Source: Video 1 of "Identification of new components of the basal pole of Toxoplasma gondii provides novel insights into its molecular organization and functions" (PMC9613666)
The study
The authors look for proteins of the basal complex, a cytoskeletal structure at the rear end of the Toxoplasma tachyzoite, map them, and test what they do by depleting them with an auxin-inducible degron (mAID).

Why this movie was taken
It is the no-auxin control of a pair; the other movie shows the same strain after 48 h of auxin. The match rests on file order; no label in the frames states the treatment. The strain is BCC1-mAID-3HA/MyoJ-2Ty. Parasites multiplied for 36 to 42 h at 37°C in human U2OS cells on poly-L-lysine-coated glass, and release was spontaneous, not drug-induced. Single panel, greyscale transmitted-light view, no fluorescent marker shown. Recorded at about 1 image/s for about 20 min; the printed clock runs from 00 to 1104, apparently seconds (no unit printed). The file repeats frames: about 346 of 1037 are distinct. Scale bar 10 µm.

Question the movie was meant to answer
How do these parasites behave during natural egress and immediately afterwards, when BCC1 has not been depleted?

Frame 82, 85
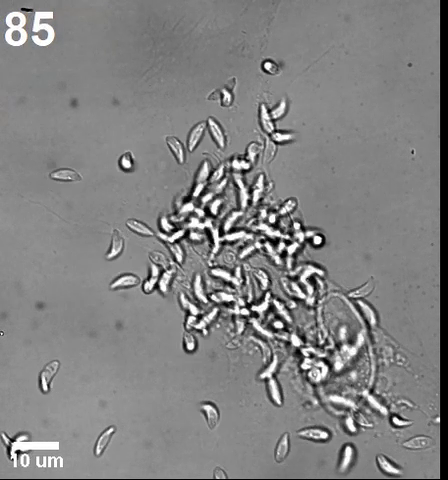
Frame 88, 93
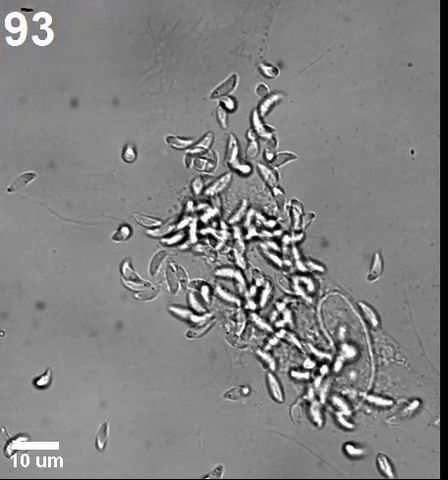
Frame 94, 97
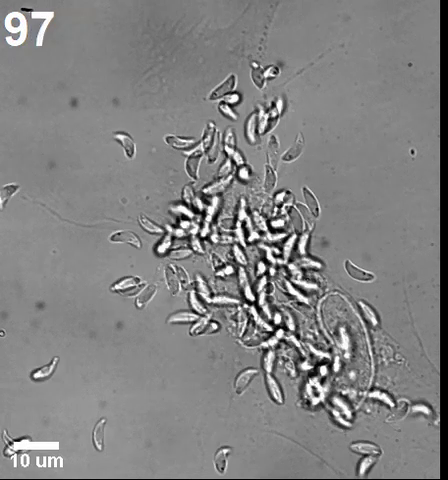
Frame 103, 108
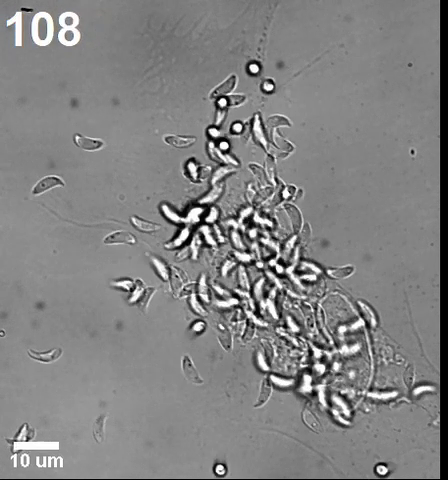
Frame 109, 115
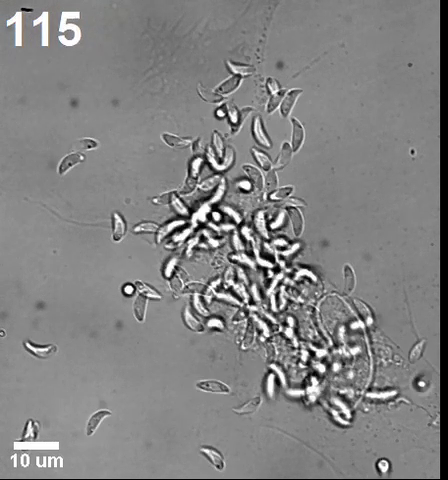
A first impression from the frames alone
Small ring-like bodies recur at fixed sites for about 18 minutes, and tachyzoites repeatedly converge on them. Seen: comparing close-ups, a ring about 2 µm across in the cleared vacuole at clock 29 lies close to a dark-rimmed ring visible from about 217 to 377. A second site, slightly nearer the lower knot, shows a ring or dark spot around 251-283, 535-597, 883-913 and 977-1041. A dark spot is again near the first site at 1071-1104, with parasite ends meeting there at 1104; parasites also meet near the second site at 1009. Positions are read by eye from contact sheets, and identity across gaps is not proven. The notes treated these rings as separate, short sightings. Established: siblings normally share a residual body at their basal poles. Inference: one or two residual bodies may stay stuck to the substrate and act as tethers or adhesive foci, which would explain why the narrow bridge re-forms at the same place and why rosettes reappear with changed members.

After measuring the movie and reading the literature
Small round leftovers remain after Toxoplasma parasites escape
In one movie, after Toxoplasma parasites burst out of a cell, a few small round bodies, possibly leftovers of the shared vacuole, are seen on and off near the same spots for minutes, but parasite ends do not gather at them more than elsewhere.

Toxoplasma tachyzoites grow inside a vacuole joined at their rear ends to a shared lump, the residual body. The first reader saw small rings recurring at two fixed sites after escape, with parasites converging on them, and suggested that residual bodies act as tethers.

Two things count against that. First, convergence. Compared with positions of similar parasite cover, parasite ends within 8 px exceed the median in only 1 of 8 ring epochs (B at 413-583, 90th percentile); at 16 px the count is 4 of 8. The same measure puts the visible upper knot at the 100th percentile at 8 px (earlier maps). Second, permanence. The bodies are hidden for tens of seconds to minutes, ring patches persist no longer than random core patches, and time projections show no fixed rings. During the first minute two rings move 2-4 µm.

The rings themselves are real. They are about 2-2.7 µm wide and appear at four or more sites in this one vacuole. At three of four sites a ring is seen bare at some time. For ring C, no bright parasite lies within 8 px in 25 of 26 sampled frames from its two bare epochs, so it is not an overlap of edges. Two background corners drift less than half a pixel. Some dark spots at A and B could still be upright parasites or gaps.

Contact does occur: by eye, a parasite end or edge abuts A, B and C at some time, usually one or two parasites. One arrival and departure was followed in full, at ring C between frames 303 and 383. Whether contact means adhesion is untested.

The auxin movie has a dense core where such rings cannot be resolved, so repetition is not testable.

Leftover residual bodies are the likeliest identity, other vesicles the main rival; unlabelled transmitted light cannot separate them. The passages found in the source paper discuss exit speed, jerky movement and twirling in these movies. Figures 6, 7 and 8 show intact vacuoles or other assays, not egress, and the supplement has only the movie legends. Others have already reported that the residual body is left behind at egress (Periz 2017; Tosetti 2019) and that disordered vacuoles, with several residual bodies, disperse less well. All that is left as new is possible docking, seen in full once. A live residual-body label with a basal-pole tag would decide it.

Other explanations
1. Host vesicles, blebs or droplets: about 30%. For: granular debris, dark droplets next to D. Against: nothing decisive.
2. Upright parasites or poles seen end-on as the main source: about 8%; likely for some dark spots at A and B. For: the paper describes parasites standing and spinning on the posterior pole. Against: pale bare rings C and D differ from the bright-centred, dark-rimmed upright parasites.
3. Crossing edges or gaps between parasites as the main source: about 7%; probably explains late dark spots (1017-1037). Against for C: 25 of 26 sampled frames have no bright parasite within 8 px.
4. Drift or focus artefact: unlikely; drift under 0.5 px in two background corners. Focus may change bright to dark appearance.
Separate from identity: bodies acting as lasting tethers or foci, about 5%.

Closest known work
Nearest: PMC5375643 (Periz 2017, opened in passages): 'the residual body remains intact during egress and is left behind', ionophore-induced, F-actin label. PMC6372287 (Tosetti 2019, opened in passages): residual body left behind as a single stained structure after BIPPO. Same: a body remains after parasites go. Differs here: natural egress, unlabelled, about 18 min, several bodies, one parasite docking.
PMC6147133 (ASH4, opened in passages): disordered vacuoles with several residual bodies disperse less after egress, also in wild type. Differs: no docking on a leftover body in passages read.
PMC5477499 (Frénal 2017, opened in passages): connection through the residual body inside the vacuole.
PMC6785269 (CAP): abstract only.
Left as new: only a possible docking, seen in full once.

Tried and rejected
Projections: no fixed rings emerged, knots move too slowly. Radially averaged ring template: failed on its own positives (self-match about 0.5), so its map is not used. Patch tracking: dates sightings, but ring patches persist no longer than random core patches. End-point density repeated with coverage-matched positions and three radii: finds the upper knot, no consistent excess at rings. Rings in the auxin movie: not resolvable.

